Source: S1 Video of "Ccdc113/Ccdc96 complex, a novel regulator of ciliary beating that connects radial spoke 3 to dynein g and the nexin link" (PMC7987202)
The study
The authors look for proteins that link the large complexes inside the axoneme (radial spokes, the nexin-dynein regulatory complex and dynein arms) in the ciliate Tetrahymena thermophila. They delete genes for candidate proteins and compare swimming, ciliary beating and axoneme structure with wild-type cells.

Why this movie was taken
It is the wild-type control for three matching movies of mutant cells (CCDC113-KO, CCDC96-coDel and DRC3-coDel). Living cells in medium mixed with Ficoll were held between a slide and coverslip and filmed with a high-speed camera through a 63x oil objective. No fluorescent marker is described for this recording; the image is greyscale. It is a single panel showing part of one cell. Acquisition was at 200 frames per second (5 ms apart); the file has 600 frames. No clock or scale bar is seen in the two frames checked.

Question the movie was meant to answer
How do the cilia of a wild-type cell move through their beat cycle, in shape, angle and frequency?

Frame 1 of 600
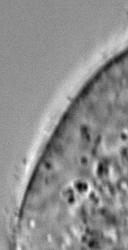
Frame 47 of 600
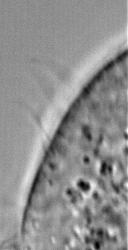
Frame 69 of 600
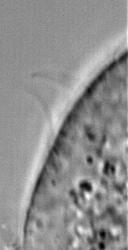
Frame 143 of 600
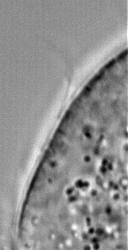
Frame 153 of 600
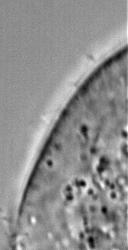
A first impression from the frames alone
The beat takes about 22 frames, but the time base is unsettled, so wild-type frequency could be about 9 Hz or roughly double. Frames: similar postures return about every 22 frames. The background says only about 300 of 600 frames are distinct, yet adjacent frames 153/154, 188/189 and 495/496 all differ in cilia or granules. These pairs cover both possible pairings, so simple pairwise duplication does not fit, at least there. Established: the published rates cited in the summary (21 ± 9 Hz and about 42 Hz) are above 9 Hz. Inference: if half the frames were repeats, or the true interval were 2.5 ms, the beat would be about 18 Hz, inside the lower published range. Otherwise these cilia really are slow, perhaps from Ficoll drag, confinement or low ATP. The answer decides whether the control is normal and whether mutant frequencies can be compared in Hz.

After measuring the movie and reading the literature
One control cell beats near nine times per second
The control movie of one cell has 600 different pictures rather than 300 doubled ones, and its cilia beat about once every 22 to 23 pictures, about 9 times a second if the stated camera speed is right, which is the rate the authors plot.

What cannot be settled comes first. The absolute frame interval has no independent check: there are no timestamps, no second wild-type movie and no Ficoll-free recording, and two accidental clocks in the images did not fix it.

Within that limit, the first reader measured the beat correctly but built the doubt on a wrong premise. In this one wild-type cell, contrast just outside the cortex peaks at 0.042-0.045 cycles per frame, with a harmonic and autocorrelation peaks at one, two and three beats. The autocorrelation period is 22-24 frames in 12 of 14 cortex positions. The two uppermost positions give about 20 frames, and two lower ones are weakly periodic with slower spectral peaks (6.6-7.6 Hz), so the rate is not perfectly uniform. Pooled over the mid cortex it is 22.6 frames, or 8.8 Hz at the stated 200 frames per second; five of five windows give 8.3-9.2 Hz.

Half the images are not repeats. None of 599 neighbouring pairs is identical, background noise is unrelated between all pairs of frames, and odd-even and even-odd pairs are equally alike. The exact-match test does find frozen frames at joins in the mutant files. Graded postures in consecutive frames make a faster, aliased beat unlikely.

The image shakes at about 0.41 cycles per frame and its brightness ripples at 0.25. Both keep phase from about frame 30 on, except for a step near frame 249 that one missing image explains; earlier slips are unresolved. These defects cannot double the period. A matching shake, allowing for alternate-frame decoding and a 1% difference, is found in 7 of 8 mutant clips. The eighth, the first DRC3 clip, does not match and may have run about a tenth slower; the evidence is weak. I could not measure mutant beat periods automatically.

The source paper already plots the answer: Fig 3J shows wild type at about 8.7 Hz and mutants at about 3-4.5 Hz, from frames counted per beat at 200 frames per second. This cell resembles their mean; because both use the same nominal rate, that agreement does not test it.

The same group later reported about 42 Hz with another camera and medium, and others 21 +/- 9 Hz on held cells. Slowing by preparation or cell state is my inference and was not tested; a misreported frame rate has no direct support. The finding is ordinary: a real period already plotted, and a duplication argument that fails.

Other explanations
1. Half the frames are repeats, so about 18 Hz: excluded for this decoded file (under 1%); 0 of 599 pairs, checks.
2. True interval 2.5 ms or shorter with 200 fps misreported: about 7%, not excluded by any measurement here. For: about 42 Hz wild type in the group's 2022 paper. Against: stated Methods, and the same camera, microscope and 200 frames/s in their 2018 paper.
3. Aliasing of a faster beat: about 2%. Frames in order show graded power and recovery postures with harmonics and a travelling pattern.
4. Dropped or spliced frames create the period: rejected. Periods before and after frame 249 agree in the mid cortex; no join at 200 or 400.
5. WT and mutant files on different clocks: unlikely for 7 of 8 mutant clips, whose y-shake unaliases to 0.413-0.415 cycles/frame against 0.410 in S1. This assumes the same shake source and the chosen alias; the frequencies differ by about 1%, and one weak x-axis estimate in S2 was 0.334. The eighth clip (first part of S4, DRC3) does not match: shake about 0.45 and ripple about 0.272-0.275. It may have been taken roughly 9-10% slower, but its lines are weak and its phase unstable.
6. Real slowing by Ficoll, confinement, temperature or low ATP: compatible, untested.

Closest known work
Nearest: PMC7987202 (source, opened): the same measurement, WT about 8.7 Hz; this cell gives 8.8 Hz. Nothing biological is left as new; only a file-quality note remains (one missing image near 249, slips before 30).
PMC9776847 (opened): same group, 2022, WT about 42 Hz at 900 fps, different camera, SPP medium or 1:1 with 1.5% methylcellulose.
PMC12517402 (opened): bead on the ciliary tip of a held cell, 21 +/- 9 Hz, n=20.
PMC6208767 (opened): same camera, microscope and 200 frames/s, 10% Ficoll on polylysine; no Hz value found by my search words.
PMC12399478 (opened): later 900 fps method; wild-type value not seen in the passages read.

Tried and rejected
0.25 cycles/frame brightness ripple as a mains clock: ambiguous between 50 Hz at 200 fps and 100 Hz at 400 fps. Rolling-shutter phase gradient: none in the S4 clip (7.9e-5 rad/row), uneven in S1. Whole-image difference as a beat clock: dominated by the 0.41 cycles/frame shake. Automatic mutant periods: none reliable; the same reduced method gave only a weak 22-frame peak (0.06) on wild type, so this null means little. Joins at frames 200 and 400: none seen.

